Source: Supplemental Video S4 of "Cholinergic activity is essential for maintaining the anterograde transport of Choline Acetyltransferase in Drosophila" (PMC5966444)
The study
The authors ask how choline acetyltransferase (ChAT), a soluble enzyme that makes acetylcholine, moves in axons of the lateral chordotonal (lch5) neurons of dissected third-instar larvae with an intact nervous system, and how it relates to the motor Kinesin-2 at different ages (hours after egg laying, AEL).

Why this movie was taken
It is an extended sensitized-FRET recording at 78 h AEL, without drug treatment. chaGal4 drives ChAT tagged with mTurquoise (TQ-ChAT, donor) and the Kinesin-2 subunit KLP68D tagged with YFP (acceptor). Both panels show the same region under 405 nm excitation: top, donor emission (480-495 nm); bottom, acceptor-channel emission (535-565 nm, the FRET channel), used to report close association of the two proteins. Pseudocolour shows intensity, from black/blue (low, 8) through green, yellow and red to white (high, 375). 5 frames per second, printed clock 0 to 39.8 s; scale bar 10 µm. The axon's direction is not labelled.

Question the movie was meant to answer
How do donor and FRET-channel emissions in the axon behave over about 40 s, and where along it?

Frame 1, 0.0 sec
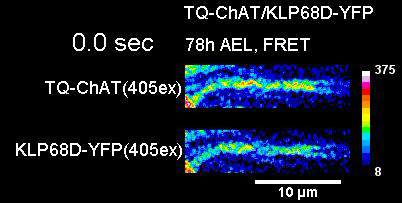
Lch5 chordotonal neurons are stretch-sensitive cholinergic neurons whose axons run to the ventral nerve cord. Their terminals need ChAT to make acetylcholine, but the enzyme is made mainly in the cell body and must travel the length of the axon. ChAT is soluble, so diffusion alone would spread it slowly and evenly. Other work indicates that Kinesin-2, a microtubule motor containing KLP68D, helps move it toward the synapse. The experiment asks where, and for how long, enzyme and motor come close enough (within roughly 10 nm) for TQ-ChAT to pass energy to KLP68D-YFP.

At the start, ChAT already fills most of this roughly 19 µm stretch of axon, but unevenly: enriched segments a few micrometres long are separated by weaker gaps, and the signal fades toward one end. The FRET channel is dimmer but broadly follows the donor, strongest along the arched segment and at the opposite, brightest end. Some ChAT is therefore probably near the motor here, directly or within a shared complex. Donor bleed-through and direct YFP excitation could also create this overlap, and fading at one end may partly reflect the axon leaving focus. One frame cannot show movement, and the axon's direction is unknown.

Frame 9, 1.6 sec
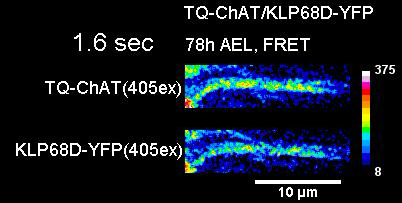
Over these 1.6 s, most ChAT stays where it was: the arched segment and the segment beyond it remain enriched, and the gap between them stays weaker although its depth varies. This does not mean that the enzyme is still. If enriched segments are simply thicker axon or overlapping axons, freely diffusing ChAT would fill them to the same level while individual molecules come and go. Retention in complexes would look the same. Heterotrimeric Kinesin-2 moves at about 0.3-0.5 µm/s in other work on *C. elegans* (PMC7018031), so it would cover under 1 µm, too little to shift a segment visibly.

The FRET channel still broadly follows the donor. Its small peaks appear and vanish from one frame to the next, so they cannot be read as ChAT binding or leaving the motor.

The earlier note treated this as one axon, but it may be several lch5 axons bundled together: a faint strand converges on the arch, and the donor divides into two thin tracks toward the dim end in several frames.

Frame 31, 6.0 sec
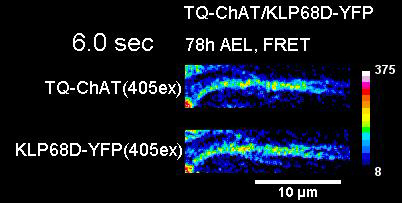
TQ-ChAT emission is falling along the whole bundle without a matching gain in the FRET channel. By 6.0 s the donor has lost about 15% of its starting signal in the arch's end and the far segment and about 30% in the thin tracks and neighbouring strand, while the FRET channel stays almost flat. Closer ChAT-motor association should brighten the acceptor as the donor dims, so this early loss looks more like donor bleaching or light-induced darkening. Falling bleed-through could hide a small FRET gain.

Both ChAT-rich segments keep their places. Kinesin-2 at a typical 0.5 µm/s would cover about 2 µm in these 4.4 s, so the bulk of the enzyme is not riding as one mass at motor speed. A small moving fraction could be lost in the flicker, and steady flow or free exchange through a locally thicker axon would also look stationary.

The faint strand, earlier described as converging on the arch, seems to reappear on the axon's other side, so it probably crosses; overlap there could add some signal at the arch's end.

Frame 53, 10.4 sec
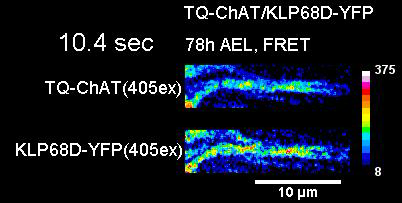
The FRET channel begins to rise from about 8 s over the arched segment and the one beyond it, so KLP68D and ChAT may now be in closer association there. By 10.4 s it is roughly a sixth above its starting level at the arch's end and in the far segment. TQ-ChAT has fallen by about a fifth since the start in the same places, but much of that loss came before the FRET channel moved. Bleed-through cannot explain a rise while the donor falls. More enzyme-motor complexes could, and so could extra or more directly excited KLP68D-YFP. The brightest end does not share the rise, although its donor falls too.

The neighbouring strand gains proportionally more in the FRET channel while its donor fades. At the start its FRET-to-donor balance matched the main axon's, so a fixed difference in motor and enzyme content cannot account for the difference now developing. At 9.0 s it can be followed across the axon near the gap, supporting a crossing.

Both enriched ChAT segments stay in place, although motor-speed transport would cover about 2 µm, and no travelling packet is traceable.

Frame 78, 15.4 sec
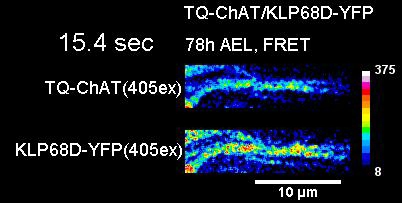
KLP68D and ChAT may remain in close association, with the FRET channel climbing gradually along both enriched segments. TQ-ChAT emission, already about a fifth below its start, now falls by only a few percent. The steep donor loss and the FRET gain are thus largely separated in time. If new enzyme-motor complexes drove both, the two should change together; donor bleaching followed by a separate acceptor-side change fits more easily.

The gain is no longer confined to those segments. The neighbouring strand has been brightening in the FRET channel too, and by 15.4 s the axon's brightest end joins in. Such a broad change could come from binding in several axons, but also from 405 nm light returning dark YFP to its fluorescent state, so acceptor controls would be needed to decide.

In the far segment, the strongest FRET peaks lie about 1-2 µm nearer the dim end than at 10.4 s. They jump by most of a micrometre between consecutive frames, whereas the segment's average peak keeps its place, so this is flicker with no sign of motor-driven movement.

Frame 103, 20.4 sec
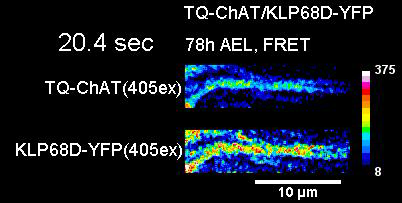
KLP68D and ChAT may remain closely associated along the axon, as the FRET channel rises by a further eighth or so in both enriched segments and the brightest end now gains too. The pattern along the axon does not become more even. The FRET channel almost bridges the weak gap at 20.4 s, but averaged over these 5 s the gap keeps about 70% of its neighbours' level in both channels, so the apparent bridge is flicker. The donor is nearly level, about 5% lower. Energy transfer could produce this rise, but so could growing direct YFP emission.

The neighbouring strand gains most, by about 40%, although its donor stays weak and level. It holds a FRET-channel focus within about 0.5 µm of the same place throughout, whereas Kinesin-2 at 0.5 µm/s would carry it about 2.5 µm. Some KLP68D is therefore probably paused or held there, exchanging at a fixed site, or filling a thicker spot. A gain this large over so little donor is hard to assign to TQ-ChAT passing on energy.

In the far segment, FRET peaks shift both ways without steady progress, which fits noise.

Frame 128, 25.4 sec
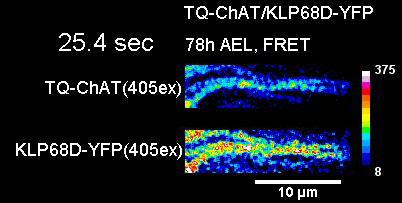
ChAT and KLP68D look most enriched together at the end of the arched segment, 1-2 µm short of where the neighbouring strand crosses. From 21.2 s the FRET channel repeatedly reaches the top of its range there. The TQ-ChAT peak stays within about 1 µm, although Kinesin-2 at 0.5 µm/s would cover about 2.5 µm. Complexes may be paused or exchanging at this spot. Because the donor is also high and does not dip as FRET peaks, a thicker axon or overlap with the strand could contribute.

Toward the dim end, the two thin tracks do something new: their TQ-ChAT signal rises by roughly 10-15% from about 21 s, against the fading or level trend elsewhere, and their FRET channel climbs faster than in the far segment. A little more ChAT and motor may be entering these separate axons. The tracks also shift sideways by a fraction of a micrometre around this time, so axons coming into better focus are at least as likely. No peak advances steadily along them.

The gap stays at about 70% of its neighbours in the FRET channel, as before.

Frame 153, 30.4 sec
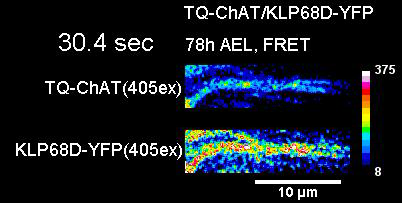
ChAT and KLP68D may remain associated in the same two enriched segments, and the FRET channel keeps climbing in both. At 28.8 s the far segment reaches the top of the range and briefly rivals the arch's end, but averaged over these 5 s it stays about a fifth weaker. Its TQ-ChAT is weaker still by comparison, so the FRET-to-donor balance is slightly higher in the far segment. Bleed-through or axon thickness alone would not explain that difference. More complexes per ChAT could, as could more directly excited KLP68D-YFP.

ChAT at the arch's end holds its place within about 1 µm, although Kinesin-2 at 0.5 µm/s would cover 2.5 µm. The far segment's FRET peaks spread and regroup from frame to frame without steady advance, so noise fits better than a travelling packet.

Toward the dim end, the FRET gain along the thin tracks levels off after about 28 s, while the donor rise seen there from 21 s persists to about 29 s and then begins to reverse. A focus change or a short-lived supply of ChAT could do this. At 30.4 s the donor resolves two tracks about 1 µm apart, supporting separate axons.

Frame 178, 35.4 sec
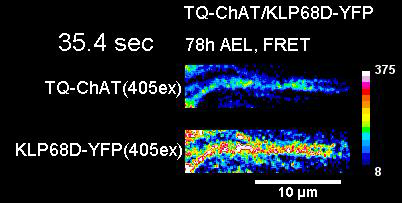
The FRET channel keeps rising along nearly the whole visible stretch, so KLP68D and ChAT may be close over much of it, but no front spreads. The thin tracks toward the dim end hold a plateau until about 34 s and then strengthen again, appearing as an almost continuous band at 35.4 s. Their far reach at 31.2 s and retreat at 32.0 s are frame-to-frame flicker rather than a moving group of motors.

The gap between the enriched segments is now slowly filling in the FRET channel, to nearly four-fifths of its neighbours' level from about two-thirds to seven-tenths at 10-20 s, while in the donor it has become relatively weaker, about three-fifths. Acceptor signal is therefore growing where TQ-ChAT is scarce. The arch's end keeps both peaks within about 1 µm, where Kinesin-2 at 0.5 µm/s would cover 2.5 µm.

The donor falls only slightly here although the FRET channel gains by about a tenth, and the neighbouring strand and brightest end remain strong too. This breadth makes growing direct YFP emission a stronger rival to new binding, although ChAT supply could mask donor quenching.

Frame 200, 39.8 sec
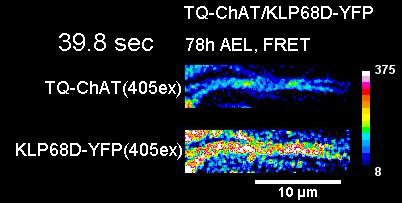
The FRET-channel gain is still growing at the end, by roughly 5-10% over the previous 5 s in both enriched segments, even though the arch's end is so close to the top of the range that further gain is partly hidden. KLP68D and ChAT may thus remain close, but TQ-ChAT falls by only a few percent, most in the far segment. The gap stays at nearly four-fifths of its neighbours in the FRET channel; its apparent emptying and refilling between frames is flicker.

At 39.8 s, the donor peaks at the arch's end and in the far segment lie within about 1 µm of their 35.4 s positions, although Kinesin-2 at 0.5 µm/s would cover about 2 µm. Toward the dim end, two tracks reappear in both channels, supporting separate axons.

Over 40 s, ChAT keeps a nearly fixed pattern while its emission drops by about 25-40%, steepest in the first 10 s, and the FRET channel doubles, almost entirely after 8 s. The neighbouring strand rises nearly fivefold with little donor. Persistent or increasing motor association remains possible, but the mismatch in time and place makes a change in direct YFP emission the more economical reading.

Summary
Lch5 neurons must carry soluble ChAT from the cell body to cholinergic terminals, and other work implicates Kinesin-2 in this transport. Here TQ-ChAT stays unevenly distributed for 40 s. The arched segment's end and the segment beyond it remain enriched, about 5-6 µm apart, with no traceable packet moving between them; one standing roughly a fifth above the local signal should have shown up. A fixed pattern need not mean held enzyme. In the study's photobleaching movie at the same age, bleached axons regain GFP-ChAT within about 5 s, fastest nearest the bright end. Mobile ChAT exchanging through thicker or overlapping axons is therefore at least as likely as retention.

Two changes are clear, and they are out of step. TQ-ChAT emission falls by about 25-40%, steepest in the first 10 s. The FRET channel stays flat until about 8 s, then rises almost steadily to twice its starting level by 39.8 s. Closer ChAT-KLP68D association predicts opposite changes at the same time and place. Instead, the early donor loss brings no FRET gain, and the later gain comes with little donor loss. Donor bleaching plus growing direct YFP emission explains this more simply, although added association is not excluded.

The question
Donor emission declines along the whole visible stretch, apart from a brief rise in two thin tracks toward the dim end (21-29 s), probably from refocusing. FRET-channel emission rises almost everywhere: about twofold in the arch and far segment, 2.4-fold in the gap between them, nearly threefold toward the dim end, 1.5-fold in the brightest end, and nearly fivefold in the neighbouring strand. The gap fills slowly from about 25 s. Compare 0.0, 8, 20.4 and 39.8 s.

The movie answers partly. The direction, timing and location of both changes are clear; the share due to energy transfer is not. These two channels alone cannot separate it from bleed-through or direct YFP excitation. In fused mTurquoise2-YFP pairs under 420 nm light, the acceptor bleaches and the donor brightens (PMC5607329), the reverse of this movie, so acceptor bleaching is not the explanation. No directed movement is resolved, and a single untreated 78 h recording cannot show age dependence.

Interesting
1. The neighbouring strand starts with the same FRET-to-donor balance as the main axon and ends near six to one, with a fixed focus just before its crossing. Little donor remains there to pass on energy, so KLP68D-YFP itself is probably becoming brighter, and the focus may be a motor-rich or thicker site. I am confident of the imbalance, not its cause. YFP excitation at 514 nm, acceptor bleaching and a microtubule marker would test this.

2. The ChAT peaks at the arch's end and in the far segment keep their positions within about 1 µm despite overall dimming. They could be axonal swellings filled with mobile enzyme, or retained complexes. I am confident they persist. Photobleaching recovery at these sites with a soluble volume marker, with and without Kinesin-2 loss, would distinguish these.

3. The donor falls first and the FRET channel rises later, including outside the main axons, where the donor surroundings darken. This suggests two separate light-driven processes, with out-of-focus axons contributing. I am fairly sure of the timing, not its cause. YFP-only, donor-only and non-binding ChAT controls under identical 405 nm exposure, or pausing the light midway, would test it.

